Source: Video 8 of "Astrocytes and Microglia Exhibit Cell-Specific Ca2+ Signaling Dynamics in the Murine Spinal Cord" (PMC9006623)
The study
The authors use two-photon microscopy to record spontaneous calcium signals in astrocytes and microglia of the adult mouse spinal cord, in acute slices and in living mice through a chronic window implanted after laminectomy (removal of vertebral bone over the cord), imaged 1, 2 and 7 days after surgery.

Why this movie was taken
It is the microglia recording in living white matter one day after surgery (printed label: "Microglia WM in vivo (d1)"). Tamoxifen-treated CX3CR1-CreERT2 x GCaMP3 reporter mice express the calcium sensor GCaMP3 in the cytoplasm of microglia, so it shows cell shape and brightens when calcium rises. The mouse is lightly anaesthetised with isoflurane; no stimulus is applied. Single panel, one channel in false colour; the colour key is not given, but dark blue appears to be low and yellow-white high intensity. Clock in min:s, 00:00 to 04:37, 125 frames, about 2.2 s apart if evenly spaced. Scale bar 20 µm.

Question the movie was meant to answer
What do microglia look like, and where, when and over what extent does their GCaMP3 fluorescence change, if at all, during the recording?

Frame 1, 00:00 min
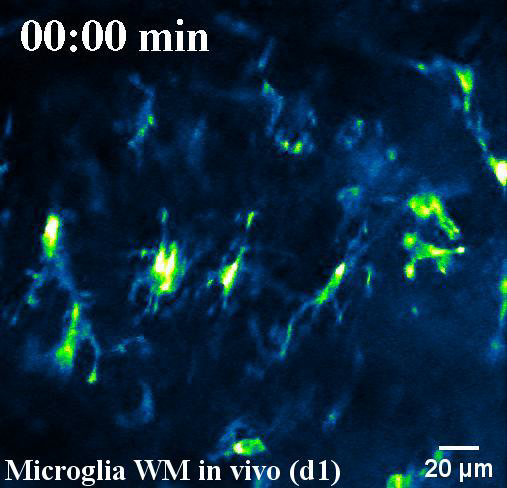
Microglia, the resident immune cells of the spinal cord, share this white matter with myelinated axons, oligodendrocytes and astrocytes, none of which are labelled. They normally survey the tissue with fine, motile processes. Their calcium can rise when, for example, ATP from damaged cells acts on purinergic receptors, releasing calcium from the endoplasmic reticulum or admitting it through the membrane. In healthy brain, spontaneous microglial calcium events are known to be rare, and injury makes them more common. One day after laminectomy, the recording asks whether these cells signal without a stimulus, and whether any signal stays in a process or fills the cell.

At the start, many cells have slender bodies with processes running roughly parallel, as expected of microglia squeezed between axon bundles. On the right, one or two cells are stouter, with short, thick arms ending in knobs. They may be microglia reacting to the surgery, though CX3CR1-driven expression also labels macrophages around vessels and in the meninges. GCaMP3 is brightest in cell bodies and thick arms and faint in thin branches, which probably reflects cytoplasmic volume and focus as much as calcium. Only change over time can show which cells are active.

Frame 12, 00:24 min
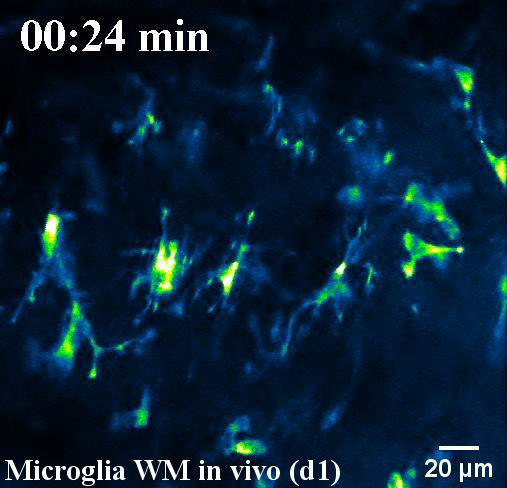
A small microglial cell near the lower left gives the first candidate for a calcium transient. Its body is faint until 00:18, brightens slightly at 00:20 and sharply by 00:22, and holds at 00:24. Its two faint arms brighten with it, while the cell keeps its L-shaped outline and position. A calcium rise through the small cell, strongest in an area about 6 by 9 µm, explains this better than a change in focus, although a fall must still be seen.

At the same moment a patch about 6 µm wide lights up on the flank of a slender cell some 120 µm away. It had been gaining slowly since about 00:09, so better focus may contribute; a local calcium rise is possible. The elongated bodies elsewhere hold steady, which argues against a movement of the whole tissue at 00:22.

Other differences are slower and change shape as well as brightness. The upper stout cell loses its rounded lobe and dims. On the left, a branch tens of micrometres long comes into view within about 4 s, far faster than microglial processes are known to extend (about 4 µm per minute at most). Slight tissue movement through the focal plane probably explains these.

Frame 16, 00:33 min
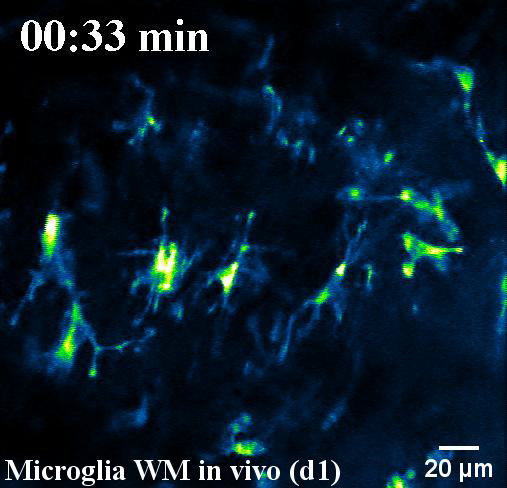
The small lower-left microglial cell completes its rise and fall, which makes it a probable calcium transient. Its GCaMP3 drops by more than half of the extra signal at 00:26 and is close to its earlier level by 00:29, with the arms fading together with the body and the outline unchanged. The bright phase lasted only about 5–7 s, short beside the 25 s or so reported for cortical microglia carrying a related sensor (PMC4424843). However, a tissue movement should have changed other cells too, and the elongated bodies stayed steady.

The patch on the slender cell's flank follows the same course, fading at 00:26 and almost gone by 00:33, so that the cell regains a narrow body. Its slower onset leaves a larger share for focus. Two cells changing together could share a cue, but one coincidence does not show that.

Fine side branches of the elongated cell at the centre become clearer. The upper stout cell's near end becomes compact and brighter where a thin process meets it. A local calcium rise there cannot be excluded, but the signal does not spread and its shape changes too. The lower stout cell keeps its thick arms, so its form is stable over these seconds.

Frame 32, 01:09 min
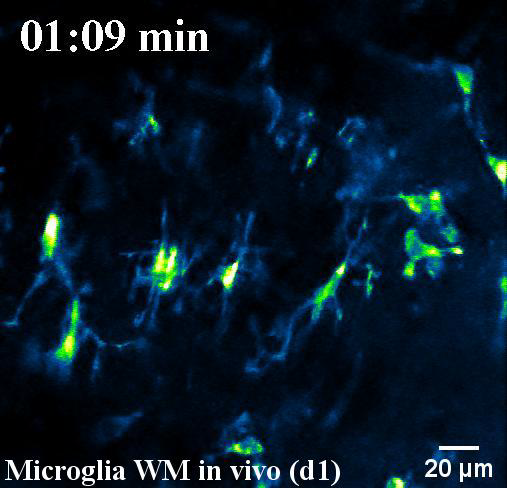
The microglia give no new well-supported calcium transient, but the slender cell beside the stout pair gains signal slowly. Between about 00:51 and 01:09 its two separate bright patches merge into a continuous, brighter body roughly 25 µm long, and the GCaMP3 signal has not yet fallen. A slow calcium rise in the body could do this. However, the body also widens and its lower process becomes traceable into a hooked end, so more of the cell has probably entered the focal plane. A short separate process between it and the stout cells brightens from 01:05, mostly in its lower half, and is a weak local candidate.

Other cells support a focal shift, because gains and losses occur together. The knob on the thin process meeting the upper stout cell fades steadily, the lower-left cell's side branch dims while another branch's tip sharpens, and the central cells' upper processes thin.

The upper stout cell changes gradually from a bar into two lobes, its brightest point shifting to the far lobe. Its neighbour also gains a lobe as one arm dims. Drift can explain both, though real reshaping by a reactive microglial cell or macrophage remains possible.

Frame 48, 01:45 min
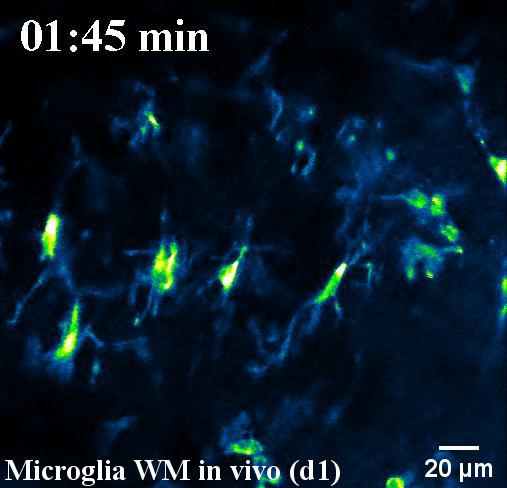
The microglia show no new clear calcium transient, and the slender cell's candidacy weakens. Its body stays bright for over 30 s without a rise and fall. Instead its lower flank narrows while its upper end brightens and the branches beyond that end become traceable, so the focal plane has probably shifted along the cell. The short process next to it falls back by 01:14, so its bright phase lasted under 10 s; that could be a small local calcium event, though its side twigs shift too.

The lower stout cell changes most. Its GCaMP3 signal falls gradually from about 01:20, and its solid arms become blurred, with small bright tips remaining. Falling calcium could dim it, but would not blur the outline. The triangular cell body at the upper right also dims from about 01:20, while a small rounded spot and a side branch of the lower-left cell emerge, again favouring slow drift in depth.

The upper stout cell resolves into two rounded lobes, the nearer briefly darker in its centre. An unlabelled compartment, such as a nucleus or phagosome, might explain that. Slow reshaping by a reactive cell remains possible.

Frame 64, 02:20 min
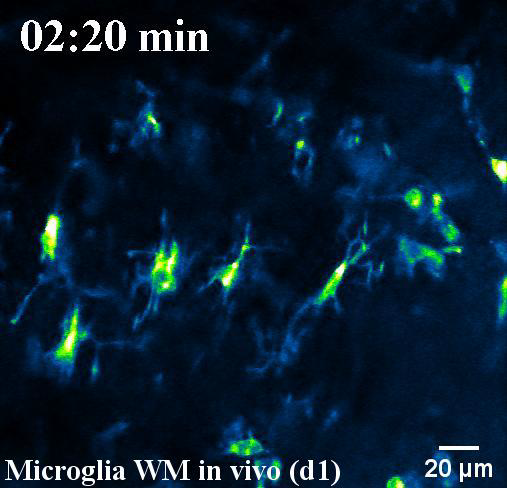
The microglia fire no new calcium transient. The elongated cells keep nearly steady GCaMP3 in their bodies over these 35 s, and no rise spreads through any of them. The slender cell's body is still bright as the fork beyond its upper end sharpens, which suits a focal shift better than a calcium event.

The stout cells keep changing gradually. The lower one loses its bright arm tips by about 02:09, then its upper band brightens. The arms fade in place rather than shorten, so this is probably drift in depth, although a modest calcium rise in the band cannot be excluded.

The upper cell's nearer lobe fills into a smooth ball about 9 µm wide. Its far lobe lengthens until it joins the rounded patch below. The two lobes may therefore not belong to one cell: the far one could be part of a folded arm linked to that patch. Slow remodelling by a reactive microglial cell or macrophage remains possible.

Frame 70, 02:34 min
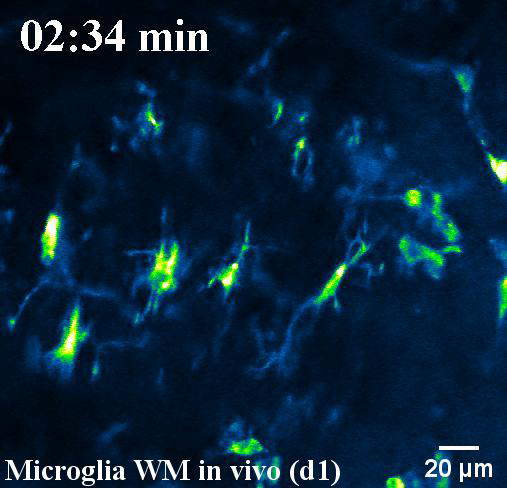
The slender microglial cell shows a brief, local candidate for a calcium event in its lower process. Two neighbouring spots near that process's branched end, within about 15 µm, peak together at 02:25. The upper spot is back to its earlier level by 02:27, while the other, which had been gaining since about 02:16, fades over about 9 s. The cell body does not rise with them; it dims by about a sixth. A process-restricted calcium rise is possible, but the branch pattern there changes from second to second and the process then sharpens into a continuous strand, so movement through focus is at least as likely. The other elongated cells keep steady GCaMP3 in their bodies.

The lower stout cell regains signal in its left arm, gradually and with a sharper outline, close to where the arm had faded earlier. That supports drift in depth over retraction, though a small local calcium rise could add to it.

Above it, the smooth ball hardly changes size, while the neighbouring lobe loses its bright tip and joins the patch below as a more even band. This strengthens the idea that lobe and patch form one folded arm, separate from the ball in this plane.

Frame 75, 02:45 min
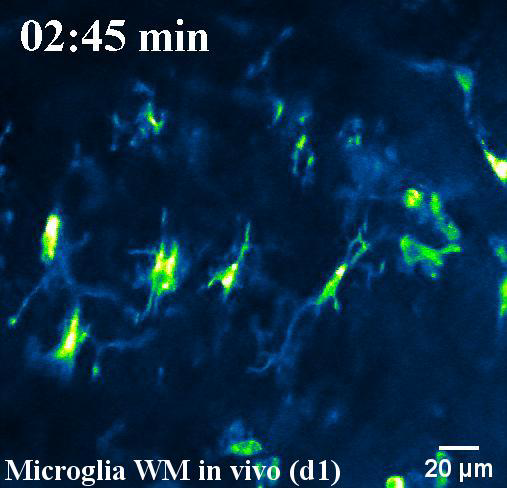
The microglia show no clear calcium transient over these 11 s. The elongated cells hold their GCaMP3 signal steady, and the slender cell's short side branch becomes slightly brighter and sharper while its body hardly changes. A local calcium rise in that branch is possible, but better focus is simpler. At the far upper right, the arm leaving the body at the edge of the field begins to brighten and looks longer, while the triangular part beyond it changes little.

The lower stout cell changes most, and in opposite directions within one cell. Its left arm and the band leading to the right arm become more continuous, while the bulge below thins until only a small spot remains by about 02:40. A calcium rise filling the cell should not erase one part as it brightens another, so a slow shift in depth probably explains this; reshaping of the bulge is possible but would be quick.

Above it, the ball stays bright as its thin process fades, and the patch on the folded arm dims. The small ring-shaped structure farther up gains a spot on one side from about 02:40 that persists to 02:45. It is a weak candidate for a local calcium signal, because the ring's outline also breaks up.

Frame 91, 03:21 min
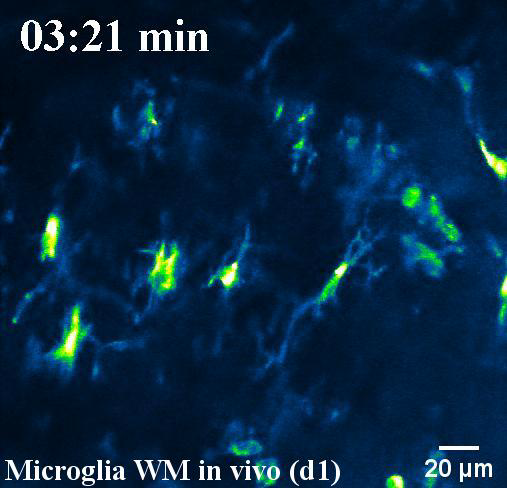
The microglia show no clear calcium transient over these 36 s, but the far upper-right cell changes strongly. The arm leaving its edge body brightens steadily until about 03:03, lights up along some 10 µm more of its length, and then stays bright. Over the same time the triangular part beyond it dims. A sustained local calcium rise is possible, but a gain this slow, with opposite change in the linked part, fits a shift in depth better; growth of that length would be unusually fast for microglia.

The elongated cells keep bright bodies while several processes fade: the slender cell's short side branch, the upper process of its central neighbour, and the branches between the two left-hand cells. Meanwhile the slender cell's far fork spreads and sharpens, and a faint upright process appears in the haze above it, again as expected of drift.

The lower stout cell dims step by step, its left arm first and its right arm mostly by 03:21, leaving a diagonal band. Falling calcium could contribute, but the arms blur as they fade. The ball evens out, and the folded arm breaks into beads, which could be defocus or real reshaping.

The spot on the ring-shaped structure largely fades by about 03:01, so it lasted roughly 20 s. That would suit a small calcium event, but the ring's outline also becomes clearer, so it remains unproven.

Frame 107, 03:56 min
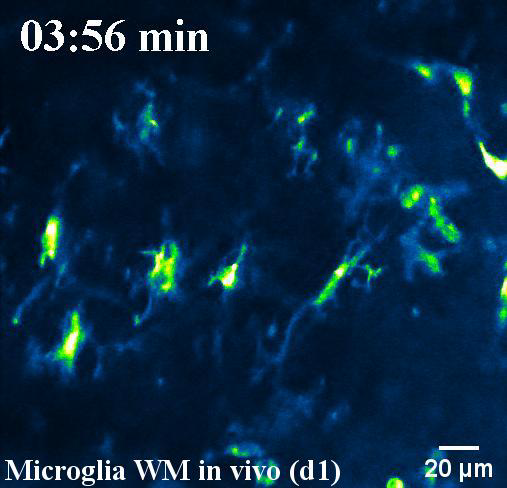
A microglial cell at the far upper right now gives the recording's largest candidate for a calcium transient. The triangular part and its process stay dim until about 03:48. The process rises first, at 03:50; the triangular part and the already bright edge body follow at 03:52, and the patch beyond the triangle from 03:54. By 03:56 GCaMP3 is high at sites spread over roughly 60 µm, and the triangle and patch keep their outlines, while the elongated cells elsewhere stay steady. Calcium spreading through one cell, perhaps from the process, would explain this better than drift. However, the middle stretch of the process, between triangle and edge body, does not brighten, and the arm of the edge body slowly fades. The parts may therefore belong to two cells, and a fall must still be seen.

Other changes are slower. The folded arm's beads rejoin by about 03:38, weakening the case for real reshaping, and the slender cell's side branch gradually sharpens. The ball gains a bright spot from 03:50, but its outline also becomes oval and a faint arm appears beside it at 03:56, so focus could contribute.

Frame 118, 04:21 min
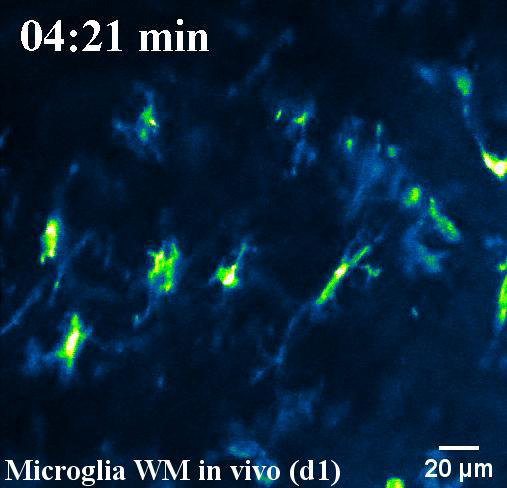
The microglial cell at the far upper right falls after its rise, making this the recording's largest well-supported calcium transient. GCaMP3 falls from 03:56, with a brief rebound at 04:12–04:15, and by 04:21 the outlying patch and connecting process are faint and the triangular part much dimmer. The edge body fades only slightly. The parts keep their positions and general outlines, so calcium being pumped out of the cytoplasm or back into the endoplasmic reticulum probably explains most of the decay, with some defocus possible.

A second, local transient follows about 50 µm away. A rounded spot roughly 6 µm wide brightens sharply at 03:59, peaks at 04:01–04:03, then fades to baseline by about 04:16. Neighbouring spots and the ball do not rise with it, favouring a signal confined to one process or small cell. The short delay alone does not show that the first cell triggered it.

The lower stout cell's left lobe also brightens in place from 04:03 to 04:08 and falls back by about 04:17, another candidate. Its band brightens less, and a faint arm beside the ball varies too, so a small movement on this side of the field could contribute. The elongated bodies stay steady as fine branches blur or shift.

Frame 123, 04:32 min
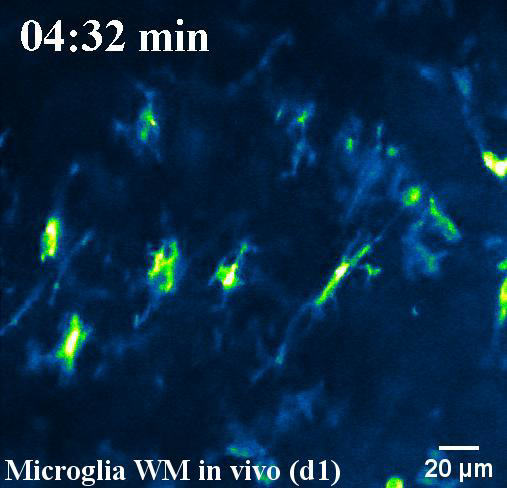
The microglial cell at the far upper right finishes most of its recovery, and no new calcium transient starts. GCaMP3 in its triangular part keeps falling in small steps and by 04:32 is close to the dim level seen before the event, with the connecting process also fading where it tapers into the body. The edge body does not follow: it stays brighter than just before the rise, so its calcium may remain raised, or focus may now favour it. The rise took roughly 5–10 s and the decay over 30 s, an asymmetry that suits rapid calcium release or entry followed by slower clearance, with GCaMP3's own kinetics adding only a little. Defocus may still contribute to the last part of the fall.

The rounded spot that flashed earlier does not fire again, and the ball, folded arm and elongated bodies hold steady. A hair-thin process beyond the slender cell's fork becomes traceable toward the ball, probably through slightly better focus; this does not show that the two cells touch.

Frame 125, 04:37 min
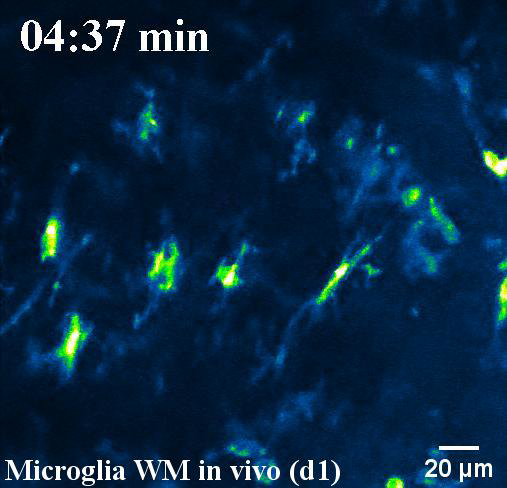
The microglia end the recording quiet, with no new calcium transient in the last 5 s. In the far upper-right cell, GCaMP3 in the triangular part and connecting process now hardly changes, which suggests the decay has levelled off near its pre-event baseline. The spot that flashed locally stays dim, and the elongated bodies hold steady. The hair-thin process traced toward the ball fades again and the slender cell's side branch dims slightly, as expected if small focus shifts control how much of these thin structures is visible.

Over 4.6 min, most microglia kept elongated bodies without a clear calcium response. Three probable transients stood out: one filling a small cell for a few seconds at 00:22, one spanning about 60 µm at 03:56, and one within a spot about 6 µm wide at 04:01. Several weaker local rises were mixed with drift. Such sparse activity could reflect normal signalling or local cues, such as ATP released after surgery. In cortex, process activity is higher about a day after window surgery than a month later, and isoflurane raises it too (PMC7402678). This movie alone cannot separate these causes; comparison with later days would help.

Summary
Microglia in this white matter lie among unlabelled axons and glia, and cytoplasmic GCaMP3 shows their form and calcium together. In vivo, small shifts in depth also change brightness, so a rise is convincing only when outlines and neighbouring cells stay fairly stable. One day after laminectomy, most cells kept slender, roughly aligned bodies without fast changes, though several brightened or dimmed over minutes as fine processes appeared and faded. Stouter cells or arms on the right changed slowly, mostly with blur, suggesting drift; real reshaping is possible. Three faster changes are probable calcium transients. A small lower-left cell flashed, body and arms together, from 00:20 to 00:29. The far upper-right cell brightened at sites spanning about 60 µm from 03:50 to 03:56, and its triangular part then faded over more than 30 s, as if clearance were slower than release or entry. A spot about 6 µm wide flashed at 03:59, peaked to 04:03 and faded by 04:16. The upper-right triangular part was also bright from 00:00 to about 01:20 and then dimmed slowly, so focus probably shaped part of its longer course.

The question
The movie answers partly. Microglia mostly have elongated bodies with thin processes, alongside some stout, lobed or ring-like profiles (00:00, 01:09, 02:34). Their GCaMP3 is mostly free of fast change. The largest event is in the far upper-right cell: dim at 03:41, bright in several parts at 03:56, dim again except for its edge body at 04:37. Two smaller events were confined to a small cell (00:22) and to one spot (04:01–04:03). Weaker local rises on the slender cell's flank (00:22), in its lower process (02:25) and in the lower stout cell (04:08) may include focus. Thus activity looked sparse, from a few micrometres to about 60 µm, lasting from about 5 s to over 30 s. One plane, one channel and depth drift leave amplitude, exact extent and event number uncertain, and this movie alone cannot show the effect of surgery.

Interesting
First, the lower-left cell and a patch on the slender cell about 120 µm away rose and fell together at 00:22, while cells between them stayed steady. They might share a diffusible or vascular cue, or this may be chance; confidence is low. In mouse cortex, synchronous microglial calcium was seen only after inflammatory priming plus injury or neuronal hyperactivity (PMC4424843). Faster volumetric imaging with a calcium-independent red reporter, then P2Y12 block, would test this, and would also show whether the far upper-right event began in its process, where the rise came first.

Second, a labelled loop about 10 by 23 µm surrounded a dark centre around 02:05–02:34. It was two separate strips before, and looked broken by 03:56. A microglial process may have wrapped a cell, axon bundle or myelin debris, or drift may have carried an existing shape or overlapping processes through the plane. Confidence is low; z-stacks with myelin, axon and lysosome labels would help.

Third, the central cells kept bright bodies while thin processes visible at 01:09 had largely disappeared by 04:37. They could be withdrawing or redirecting surveillance, but drift is more likely; confidence in retraction is low. Repeated z-stacks with a second structural label would separate these, and comparison with awake mice would test for an anaesthetic effect, since isoflurane raised process calcium in cortical microglia (PMC7402678).

